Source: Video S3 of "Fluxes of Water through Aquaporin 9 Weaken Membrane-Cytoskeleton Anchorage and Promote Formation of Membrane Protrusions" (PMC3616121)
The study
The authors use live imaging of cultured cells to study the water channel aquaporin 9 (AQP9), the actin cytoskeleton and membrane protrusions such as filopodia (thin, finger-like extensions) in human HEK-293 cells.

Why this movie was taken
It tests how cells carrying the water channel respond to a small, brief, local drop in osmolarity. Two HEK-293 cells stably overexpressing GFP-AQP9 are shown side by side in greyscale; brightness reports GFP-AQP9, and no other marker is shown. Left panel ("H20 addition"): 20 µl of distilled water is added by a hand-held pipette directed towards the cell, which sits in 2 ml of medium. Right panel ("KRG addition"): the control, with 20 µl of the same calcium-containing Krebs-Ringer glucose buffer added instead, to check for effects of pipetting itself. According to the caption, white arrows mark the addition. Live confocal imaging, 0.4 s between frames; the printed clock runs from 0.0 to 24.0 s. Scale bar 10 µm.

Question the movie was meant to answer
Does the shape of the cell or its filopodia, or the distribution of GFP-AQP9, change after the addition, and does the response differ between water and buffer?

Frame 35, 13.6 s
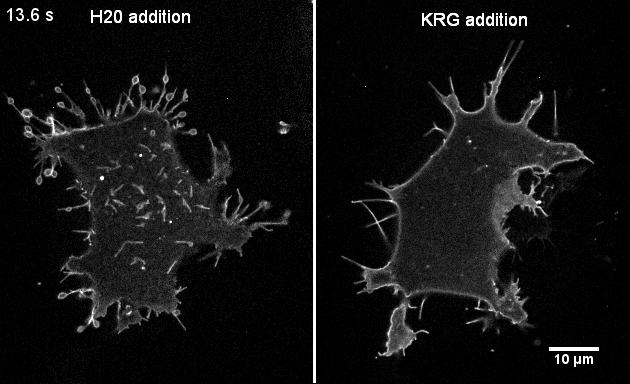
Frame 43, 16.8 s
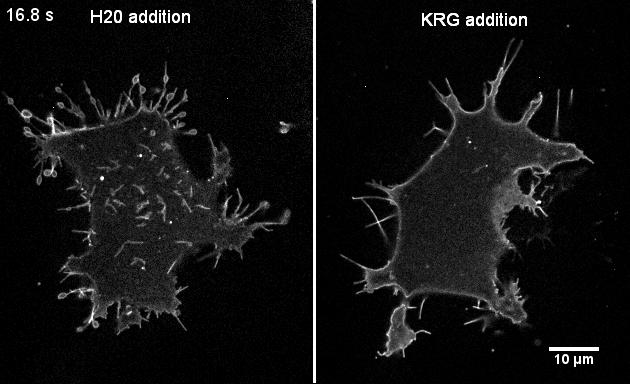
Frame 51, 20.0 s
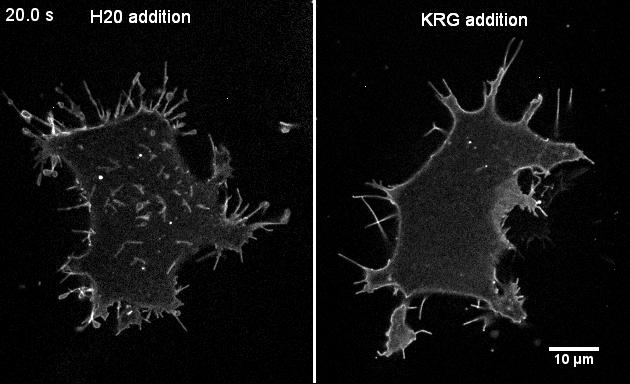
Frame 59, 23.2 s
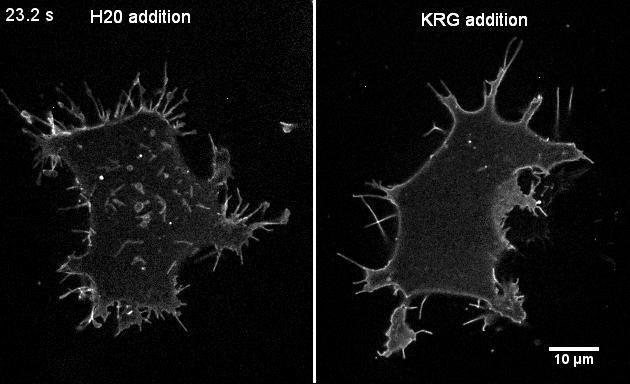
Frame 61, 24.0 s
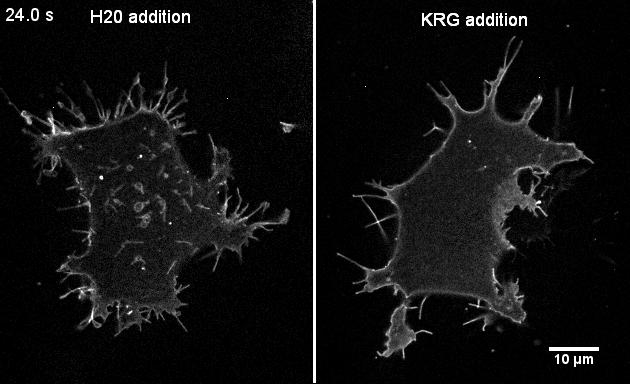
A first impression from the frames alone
Rods over the body open into rings and loops more than 13 s after the addition, while the peripheral bulbs empty. The rods stay slender while the peripheral filopodia inflate. From about 18 s several broaden into rings or loops with dark centres, still present at 24.0 s. This opposite timing fits ventral protrusions in a narrow cell-substrate gap that dilution reaches late and leaves late. That location is inference, and a slow focus drift (the interior dims) could expose other parts of them. If real, one pulse gives two osmotic exposures on the same cell, and the rods report dilution under the cell.

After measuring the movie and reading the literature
Late rings under cells as swelling reverses
In two of two filmed cells given a brief splash or jet of water, the cell edge swelled at once, while a few spots over the middle of the cell opened into small hollow rings only several seconds later; the cause, possibly water trapped between the recovering cell and the glass, is untested.

The cause of what follows is untested: there is no z-stack, no dye and no second membrane marker, and no detector gave an unselected count. What is seen is this.

When dilute medium reaches the cell, thin protrusions round its edge balloon within a second and shrink over about 15 s. Rods over the middle behave differently. They stay slender through most of that response, then 4 of about 25 open into closed rings by eye. A ring score supports 3 of 5 sites tested: one starts at about 11–13 s and widens from 0.6 to 1.4 µm, two open at about 20–23 s. One site was too noisy and one went the wrong way. The sites were picked because they were rings late, so their early flatness is partly built in.

Body brightness rises and then falls by about 40%, so focus is not constant, but lateral drift is half a pixel and rings grow progressively out of single rods. The buffer cell shows no comparable rings by eye, but it has almost no rods, and the automated search did not separate it from the water cell.

Video S4, a second cell, gives timed pulses. In the 8 s panel 3 of 4 ring sites stay flat during release (0.80–1.08 of baseline to 10 s) and rise just after it, to 1.2–1.4 at 14 s. Edge bulbs are already large by 6–8 s, and rings remain at 50–64 s. The fourth site rises early and falls. In the 4 s panel 1 of 4 sites rises, also at 14 s, although release ended by 8 s; none of 4 rises after 1 or 2 s. So late rings occur in 2 of 2 water-treated cells, but a trigger at shut-off is not separated from a fixed delay.

Simple late arrival of dilution under the cell is unlikely: salt should cross 10 µm in about a tenth of a second (inference). The nearest known structure is the vacuole-like dilation, where water expelled by a recovering cell is trapped against the glass and pushes up central pockets of about 2 µm (PMC4490354). I give this 55%. Ring centres are not darker than the body, which leaves outward blebbing open.

The source paper reports filopodial bulbs and counts cell-body protrusions in Fig. 6C, which may include these rings. Fig. 3A is cropped to the top of this cell and ends at 16.2 s. I found no report of the late timing. This is a new case of a known kind. Dye with z-stacks, or water-permeable gel, would decide it.

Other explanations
1. Late arrival of diluted medium in the ventral gap, giving outward inflation (first reader), about 15%. For: central sites are latest. Against: free salt diffusion over 10–12 µm should take about 0.1 s (D about 1500 µm²/s; my estimate), so the lag needs about 100-fold hindrance; 3 of 4 S4 sites rise as supply stops. Missing test: impermeant dye.

2. Late outward blebbing of ventral or dorsal protrusions (cell-wide pressure, weakened cortex or contraction), about 18%. For: rods look like the edge filopodia; the paper reports cell-body bleb-like protrusions rising with pulse length; lumens are not darker than the body. Against: exposed dorsal filopodia should inflate with the edge ones. Missing test: z-stack.

3. Focus shift exposing other levels of fixed structures, about 10%. For: body intensity falls about 40% and rods dim. Against: rings widen progressively out of fixed x,y sites; S4 shows late rings with fairly steady body intensity. Missing test: focus stepping without addition.

4. Noise, compression or pipetting flow, about 2%. Against: several sites over many frames, seen in a second cell. The buffer control is weak and the automated search did not separate it from water.

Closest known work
Nearest, opened: PMC4490354 (Kosmalska 2015): VLDs, ~2 µm, ventral and central, on return from hypo- to iso-osmotic medium, from confined expelled water. Same: position, approximate size, timing near recovery. Differs: 3 min bulk shock, membrane marker, proven ventral position, no pre-existing rods. Left as possibly new: a pulse of seconds, AQP9-rich rods as starting sites, and edge and centre timing seen in the same cell.
PMC8073313 (2021; opened): VLDs in muscle cells after 55% osmotic downshock, depending on membrane lipids. These appear on downshock itself, so VLD timing is not always tied to recovery.
PMC3616121 (source; opened): immediate filopodial bulbs and a count of cell-body protrusions.
Seen in search only: PMC9944300 (inverse bleb and giant vacuole model) and PMC11599563 (lysosomal vacuoles over hours). Reuzeau 1995: cited in the papers above, not opened.

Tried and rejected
Whole-body ring detectors: counts as high before addition as after, or no different from buffer, because crossing rods mimic rings; they do not support the claim. Enclosed-hole area missed visible rings and the edge bulb; peripheral hole counts were contaminated by gaps between filopodia. Half-rise times at automatically picked sites were dominated by moving edges and showed no clear late group (median 9–11 s in every S4 panel). Fixed-centre ring scores failed at G, at the peripheral positions and at the S4 sites. S4 disks did not follow edge bulbs cleanly, and r4 in the 8 s panel ran opposite to r1–r3. An unselected ring count by a working detector was not achieved.

